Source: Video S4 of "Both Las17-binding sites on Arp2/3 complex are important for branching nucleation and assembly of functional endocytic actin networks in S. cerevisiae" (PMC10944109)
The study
Arp2/3 complex nucleates branched actin filaments when activated by WASP-family proteins such as Las17, which can bind it at two sites, one on Arp3 and one spanning Arp2 and ARPC1. The authors designed point mutations in each site and test them with purified proteins and in yeast.

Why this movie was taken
It compares wild-type complex with Arp2–ARPC1 site mutants in a cell-free bead assay. Beads about 3 µm wide, coated with GST-Las17(281–633), sit in a medium of Arp2/3 complex, capping protein, cofilin, profilin, ATP, methylcellulose and actin (10% OregonGreen 488-labelled). Widefield fluorescence, shown in grey, reports actin; the beads themselves are not labelled. Four panels: WT (top left), Arp2 V142A/Y146A (top right), ARPC1 F183A/K165D (bottom left; the text says K185D), ARPC1 W142A/V144A (bottom right). Each panel has its own clock (h:min:s), and the clocks do not match between panels. The methods give 70 s between images. The legend gives a 20 µm scale bar, not visible in the frames checked.

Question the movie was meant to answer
How do actin distribution and bead position change over time with each version of the complex?

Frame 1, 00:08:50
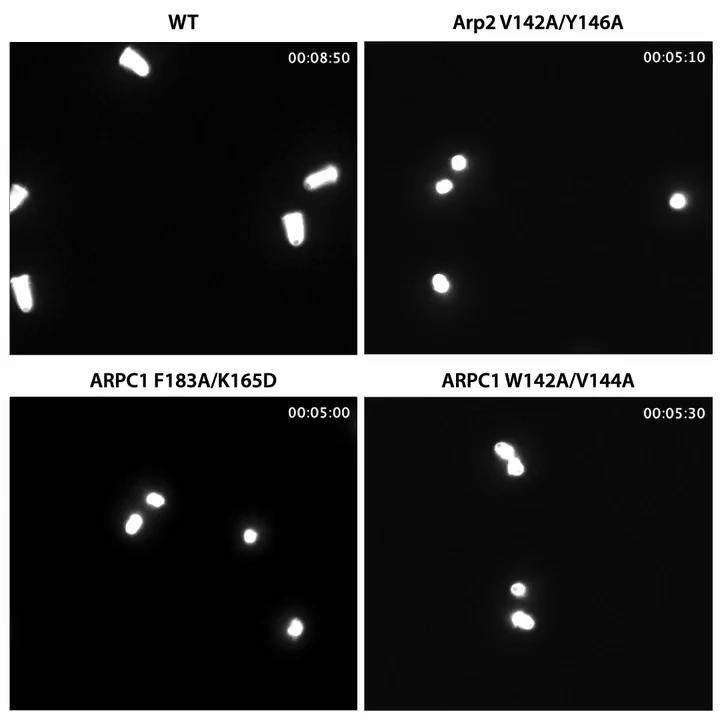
This is a minimal actin motor. Las17 on the bead hands actin monomers to Arp2/3 complex and activates it against existing filaments, so branches form at the bead surface. Capping protein stops older barbed ends, keeping growth close to the bead, while profilin and cofilin support monomer supply and turnover. In similar bead assays, the network first encloses the bead, builds stress as new actin is inserted beneath it, then breaks open on one side; continued assembly pushes the bead ahead of a comet tail. The mutations test how much this depends on Las17 binding at the Arp2–ARPC1 site.

Wild-type complex has already broken symmetry: actin forms short, thick tails, and in several a dim spot at the narrow, rounded end marks the unlabelled bead. The broader far end is the oldest actin, probably the remnant of the opened shell. All three mutants have also gathered actin at the beads, so nucleation is not abolished, but it remains in compact round or oval caps and shells, some perhaps starting to polarise. The wild-type clock is over three minutes ahead, so this difference could partly reflect age, and one frame cannot yet show movement.

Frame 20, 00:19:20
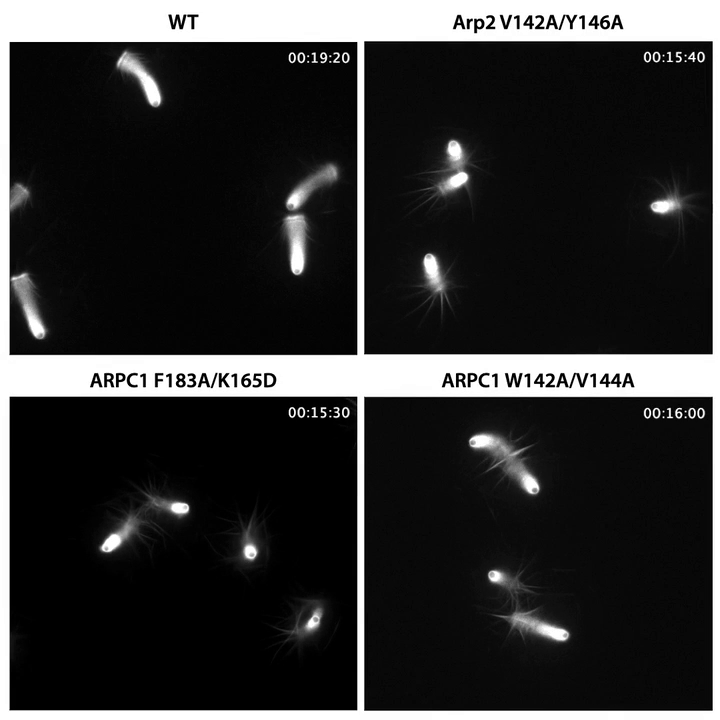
All four versions of the complex now drive motility, so the mutants' compact caps in the first frame partly reflected age. Wild-type beads advance away from nearly fixed, broad rear ends, leaving dense, mostly smooth tails. Actin stays densest behind the bead, where Las17 drives new assembly, and dims toward the old end, consistent with net disassembly helped by cofilin.

The mutants' main difference is network architecture. Their beads have left the opened shells, but long spikes radiate from the old actin behind them. These appear by about 10 minutes on the mutant clocks, whereas wild-type actin had almost none at 8:50 and only faint wisps now, so age alone does not explain them. Probably weaker activation makes fewer branches; monomers then feed fewer, longer filaments that escape the network and bundle in methylcellulose. ARPC1 W142A/V144A beads travel about as far as wild type over this interval; several beads with the other mutants lag.

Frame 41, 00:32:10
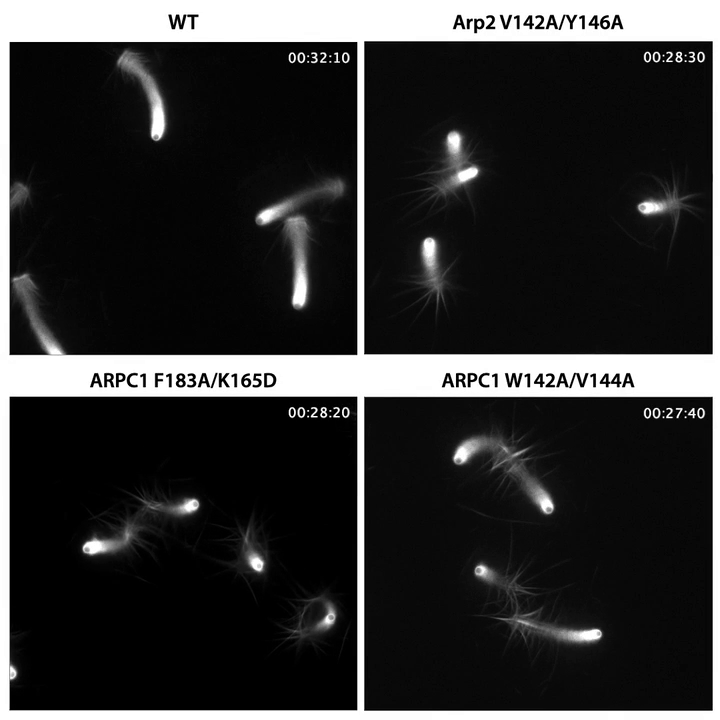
Continued Las17-driven assembly keeps pushing the beads away from mostly stationary old actin, so bead travel is largely tail growth. Wild-type beads advance steadily with no obvious slowing, implying that monomer supply has not run out. Their tails lengthen and stay cohesive while the rear dims and frays into fine wisps, as older network probably disassembles and disperses. One wild-type bead reaches the old rear rim of a neighbour at about 21:40. From then until about 29 minutes its own old end is shoved back by roughly 8 µm and its heading swings away, while the neighbour's rim yields only 1–2 µm. The blocked motor probably pushes its own stiff tail backward.

The mutants now separate by speed. Over similar intervals, Arp2 V142A/Y146A and ARPC1 F183A/K165D beads cover roughly half the wild-type distance or less. ARPC1 W142A/V144A is milder and variable: one bead matches wild type, but the others lag, so the earlier statement of similar travel no longer holds for the group. Slower branching probably limits how fast new network can push.

Spikes persist around the mutants' old actin, whereas the newer tails are smoother. One F183A/K165D bead follows a curved path, probably because assembly is uneven across its surface.

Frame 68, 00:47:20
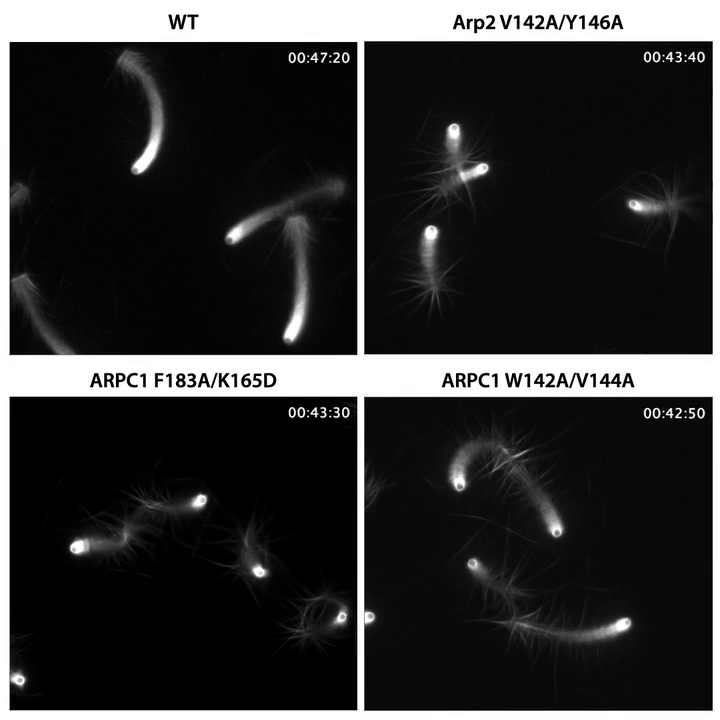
Wild-type networks keep assembling, only slightly slower than before: the beads advance smoothly by similar distances, about 1.2 µm per minute, and their cohesive tails lengthen, so usable monomer is still available. Equal time passed in every panel, so distances compare directly. Arp2 V142A/Y146A and ARPC1 F183A/K165D beads now cover only about a fifth to a third of the wild-type distance, a wider gap than before, suggesting they are slowing. Three ARPC1 W142A/V144A beads manage roughly two-thirds or more, while one crawls.

The slow mutants' tails fade while actin stays concentrated in bright rims around the beads. Las17 therefore still holds or assembles actin there, but not necessarily through Arp2/3 complex: beads without the complex also carry thin rims in this study's control, and Las17 fragments can nucleate actin alone [PMC5026357]. Too little branched network is probably made to replace what disassembles; actin around the bead's front may also oppose motion. Crosswise bands in one Arp2-mutant tail suggest uneven, pulsed growth.

Spikes now flank even newer parts of W142A/V144A tails, correcting the earlier view that these stay smooth; long filaments probably keep escaping from sparsely branched network.

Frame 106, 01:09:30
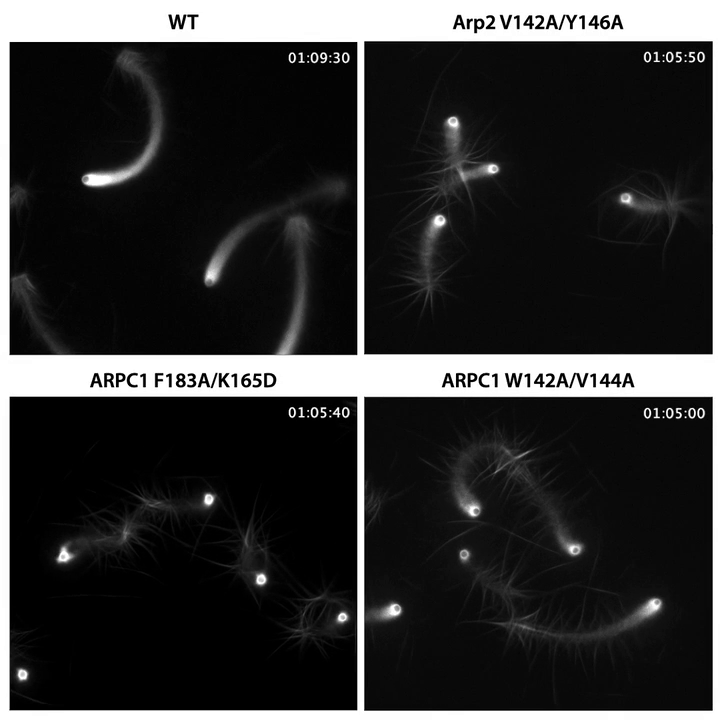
Wild-type complex still sustains motility past an hour. Two beads advance along smooth curves at a roughly steady pace, perhaps slowing slightly, with dense new network directly behind them, while a third leaves the field. The older tails stay in place but dim, consistent with disassembly, although bleaching could contribute.

Most Arp2 V142A/Y146A and ARPC1 F183A/K165D beads now cover less than a quarter of the wild-type distance, and one F183A/K165D bead has essentially stalled. In F183A/K165D, bright actin rims persist while the cohesive tail behind them nearly vanishes. Las17 therefore still holds or renews actin at the surface, but assembly probably no longer outpaces loss.

ARPC1 W142A/V144A remains intermediate, with most beads at about half to three-quarters of the wild-type distance. Its slowest bead has a faint rim and a gap before its tail, suggesting local assembly is failing.

Spikes outlast the mutants' fading networks, perhaps because bundling protects them. They may also divert monomers, adding to the slowdown.

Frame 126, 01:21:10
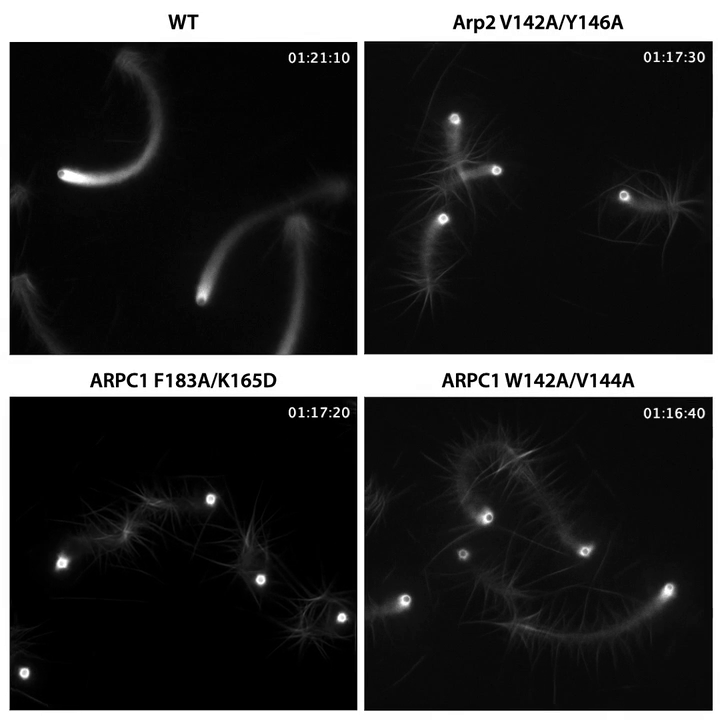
Wild-type complex still turns Las17-driven assembly into steady movement. Both beads in view keep advancing, with dense actin behind them and little at the front, so new network mostly pushes one way. Their older tails keep dimming in place.

Arp2 V142A/Y146A beads now creep about a sixth of the wild-type distance or less, and most F183A/K165D beads barely move. Bright actin still encircles them, so the surfaces keep actin, but forces around the bead may largely cancel. One F183A/K165D bead breaks the pattern: it covers nearly a third of the wild-type distance and heads sharply off its faded tail axis. Its dominant assembly site has probably shifted, no longer steered by a stiff tail.

ARPC1 W142A/V144A stays intermediate but spreads out, at roughly two-fifths to four-fifths of the wild-type distance, while its slowest bead has essentially stalled. Its moving beads' tails now dim close behind them, and one carries bright actin toward its front. This mutant is probably approaching the same failure later, as loss catches up with weaker branching.

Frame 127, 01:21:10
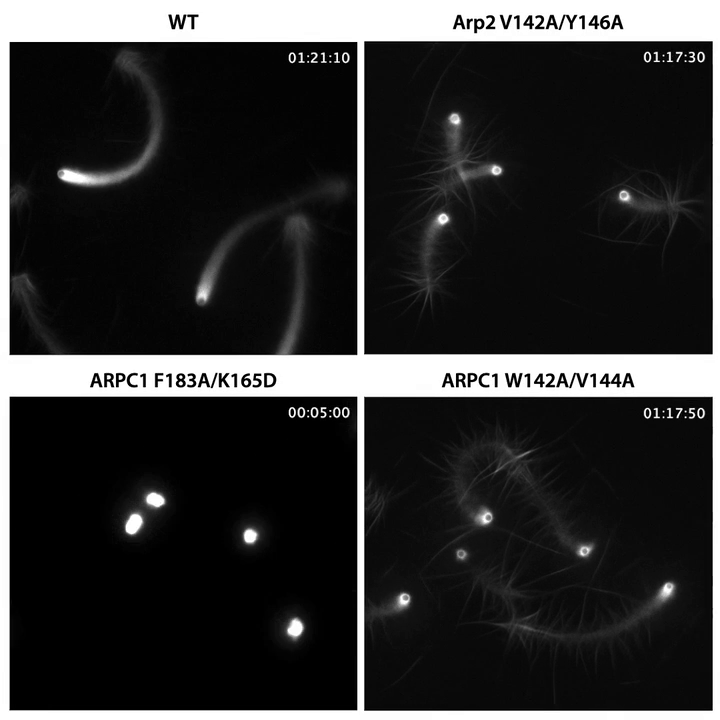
No new biology follows for three of the four versions: the wild-type and Arp2-mutant panels hold their last image, and ARPC1 W142A/V144A gains a single 70 s step, with bead shifts too small to interpret. The F183A/K165D panel has restarted at 00:05:00, so its networks have not collapsed or reset.

The restart does let this mutant's start and end be compared. At 5 minutes its complex has already gathered dense actin into compact round or oval masses, two of them elongated as if symmetry were starting to break, with no spikes visible, although saturation could hide faint ones. By 1:17 spiked actin sits close to these starting sites, while the beads lie only about 7–12 bead diameters away. This supports the spikes arising from early networks. Early accumulation is therefore robust; the mutant probably fails mainly at sustaining enough branching to replace lost network and keep pushing.

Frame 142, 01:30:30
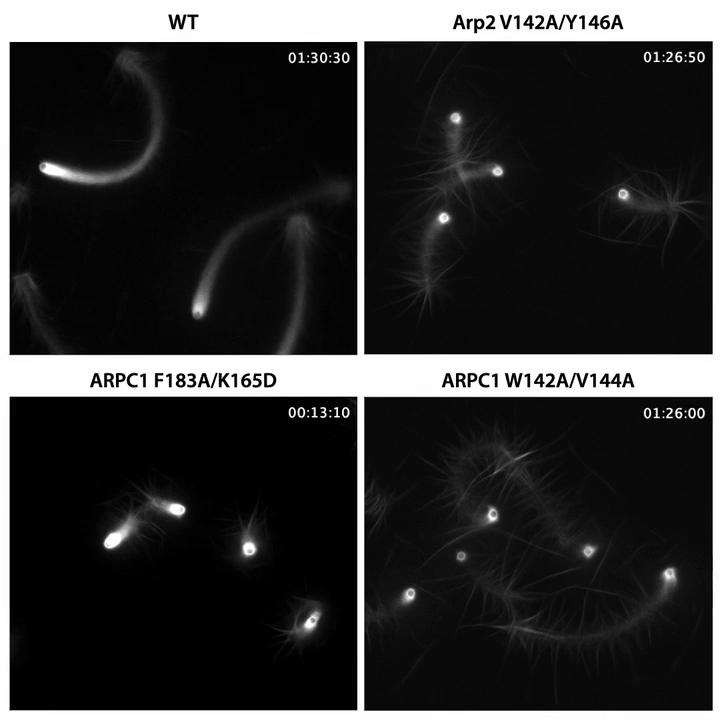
Loss now catches up with assembly in ARPC1 W142A/V144A, as suspected earlier. Three of its formerly moving beads advance only about a quarter to half as far as wild type, and the cohesive tails behind them have almost vanished, leaving actin rims. A fourth still nearly keeps pace, so failure is not synchronous. Wild-type beads keep pushing dense tails, though slightly slower. Arp2 V142A/Y146A beads barely move despite persistent rims.

The replayed F183A/K165D series shows how its motors start. Shells begin opening on one side by about 6–7 minutes, and beads move away from the old actin. Faint spikes emerge there by about 8:30, are clear by 9:40 and lengthen, so symmetry breaking comes before visible escape of long filaments. The two beads with dense actin behind them travel farthest, about 1.2–1.4 µm per minute, faster than late wild-type beads and close to young ones, while a bead already ringed by actin lags. Initial force generation is therefore good; the defect probably lies in sustaining polarised, branched assembly.

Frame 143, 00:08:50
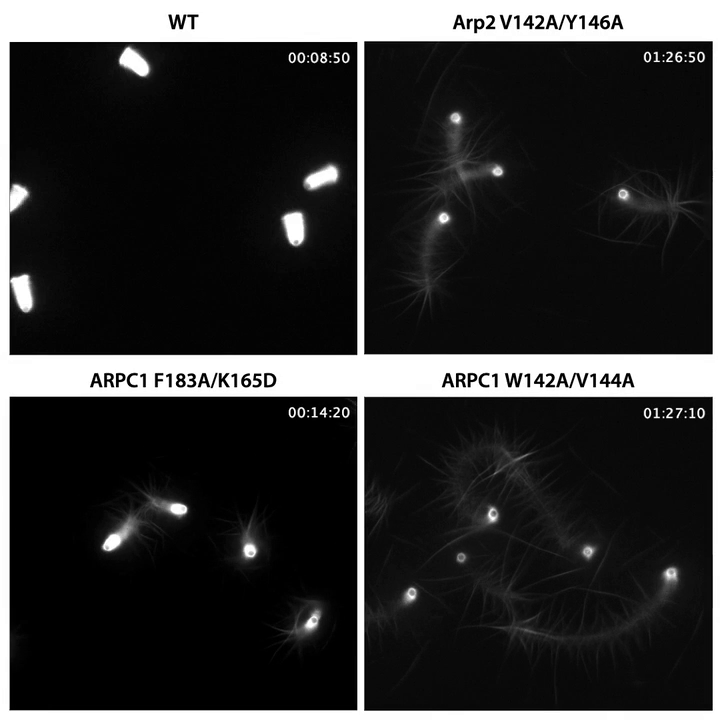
Only 70 s of new biology passes, in the two ARPC1 mutants, and their bead shifts are too small to interpret. The Arp2-mutant panel holds its last image, and the wild-type panel has restarted at 8:50, so its networks have not collapsed.

The restart shows how durable wild-type network is. Most broad rear ends present at 8:50 still mark the same sites at 1:30, dim and frayed, while the beads have moved far away; the exception is the tail pushed back when its bead met a neighbour. The old actin therefore largely stays in place as it thins, and travel comes mainly from new assembly at the bead.

It also sets young wild type beside young F183A/K165D. At 8:50 wild-type actin is dense along its whole short tail, without visible spikes. By 14:20 the mutant has strong actin only close to its beads, with dim, spiky network behind, probably because sparser branching leaves weaker tails early on. Clock zeros may differ, so the relative timing is uncertain.

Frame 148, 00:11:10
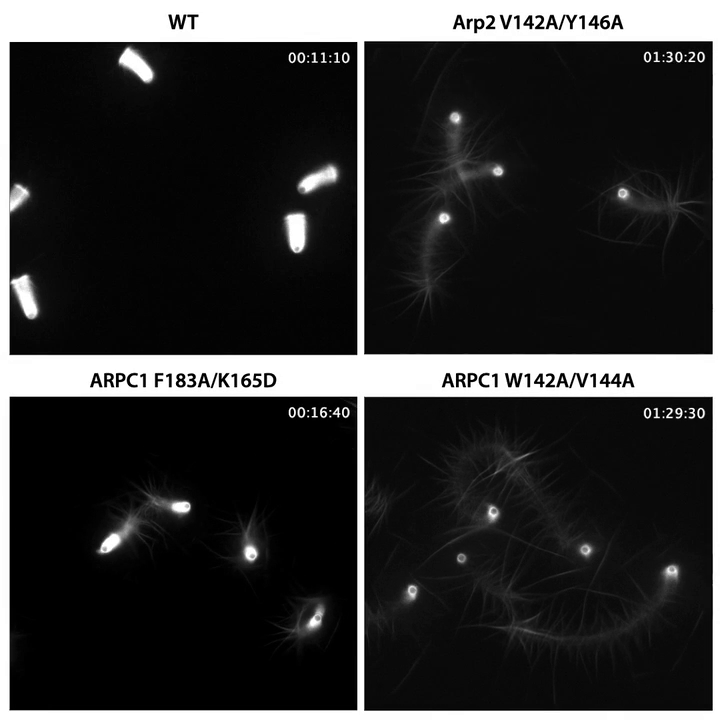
Young wild-type network is already converting branching into steady travel. All four beads whose leading ends are visible move about 3–3.5 µm in 140 s, while their broad rear ends stay put. The dim spot leads each tail, confirming that new actin is inserted at the bead. The tails lengthen and begin to dim behind the bead, yet remain smooth, and in at least one a brighter flared rim persists at the far end, supporting its origin as the opened shell. Net actin loss has probably begun, with bleaching a possible contributor.

Over an equal 140 s, two F183A/K165D beads cover roughly 60–70% of the wild-type distance, and the other two about half. This mutant's engine is therefore already below wild type, with some variation, and the better beads keep dense actin behind them.

Late W142A/V144A beads only creep, and Arp2 V142A/Y146A beads barely move in 210 s. Their persistent rims show that surface actin alone does not produce travel.

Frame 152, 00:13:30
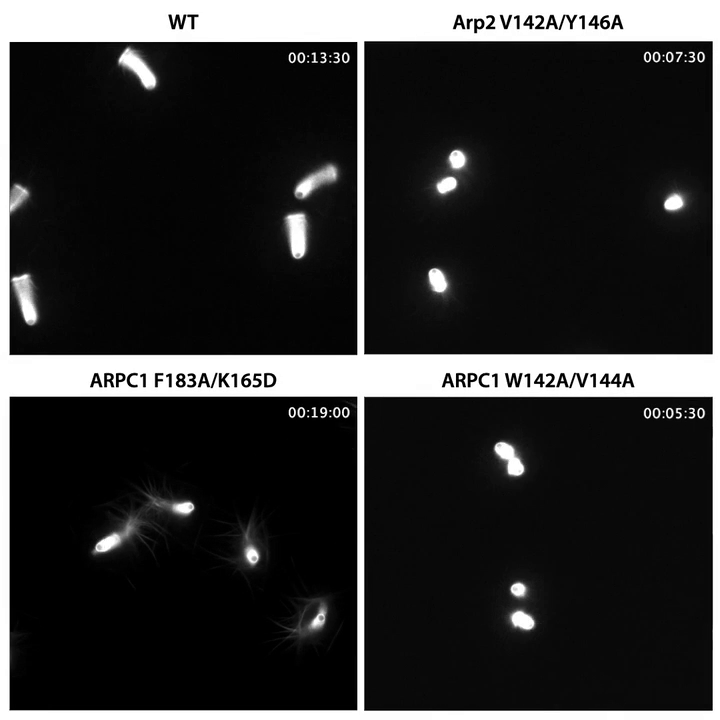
Arp2 V142A/Y146A now shows how its motors start, because its panel has restarted. At 5:10 its complex has enclosed the beads in dense, nearly round actin masses; by 7:30 these have elongated, and a dim spot marking a bead emerges at one end of at least one. This is probably symmetry breaking: the shell yields on one side and new actin pushes the bead out. Faint wisps already surround some masses, so long filaments begin escaping earlier than the roughly 10 minutes I gave before. These masses also coincide with the spiky centres seen at 1:30, confirming those as remnants of the opened shells.

ARPC1 W142A/V144A has just restarted at 5:30 with similarly dense actin, so early assembly is robust in all three mutants.

Wild-type beads keep advancing from fixed, flared rear rims as their tails dim. F183A/K165D beads cover only about half to two-thirds of that distance, with dense actin confined near the bead, probably because sparser branching already limits pushing.

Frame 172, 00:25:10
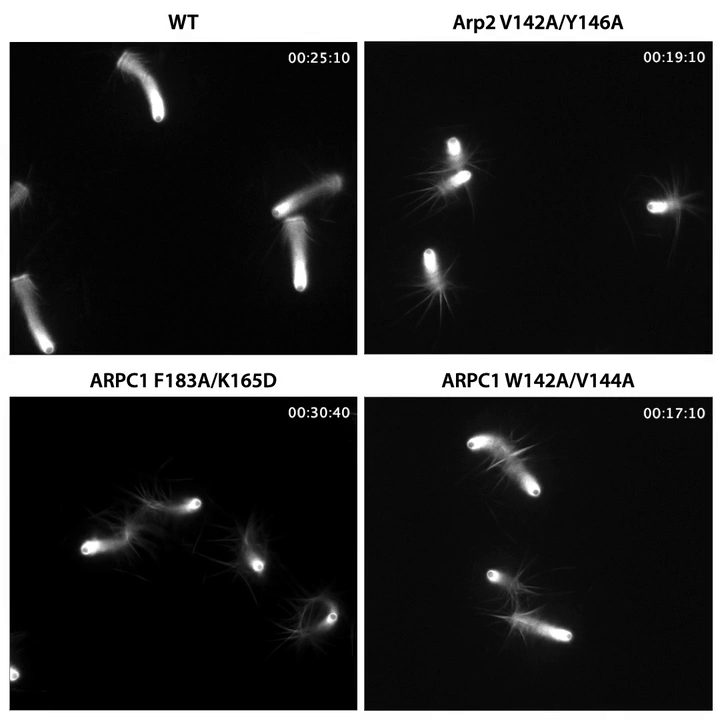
ARPC1 W142A/V144A shells now open and become efficient motors. In the same 700 s, one of its four beads travels slightly farther than wild type and three cover about three-quarters to four-fifths as much, although they are younger. Two neighbouring beads push apart from shared old actin, building tails in opposite directions. Spikes emerge there by about 9 minutes and lengthen as the beads leave. The leading bead loses no obvious thrust while spikes escape from the old actin behind it, so spikes alone do not explain slow movement.

Arp2 V142A/Y146A beads also leave their opened shells, but cover only about half the wild-type distance. Dense actin stays just behind each bead, ending abruptly at a dim, spiky remnant, probably because sparse branching yields a short, fast-thinning network.

F183A/K165D is slower still, at roughly a quarter to half of wild type. Its tails dim, and one bead leaves a curved, spiky trail, suggesting lopsided assembly.

Wild-type tails stay cohesive, with only faint wisps fraying from their rear rims. As before in this series, one bead meets a neighbour's rim and its own old end starts to slide back while the neighbour's barely moves.

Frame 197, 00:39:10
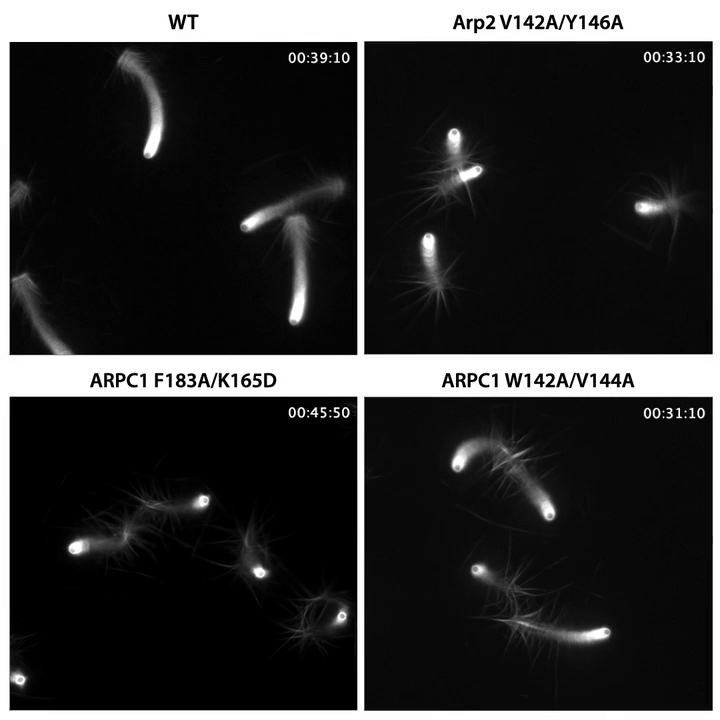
Wild-type complex still renews network fast enough for steady travel: its three trackable beads each move about 16–18 µm in 14 minutes, while their tails stay cohesive. The tail pushed back by its bead's encounter settles by about 29 minutes, and that bead passes its neighbour on a more level heading. These are the same beads replayed, so agreement with earlier notes is not an independent repeat.

ARPC1 W142A/V144A still runs close behind. One bead matches or slightly exceeds wild type, two cover about four-fifths, and the slowest less than half, with a dim tail. One of the four-fifths pair bends into a hook, probably from uneven assembly across its surface.

Arp2 V142A/Y146A beads cover only about a quarter to just under half. Crosswise bands appear in one tail by about 33 minutes, suggesting uneven growth, and actin rims around the beads become clearer as the dense tail thins. F183A/K165D moves about a fifth to a third as far despite slightly more time, with bright rims and little dense tail. Rims thus become prominent while beads still creep, probably because tail replacement weakens before surface assembly fails.

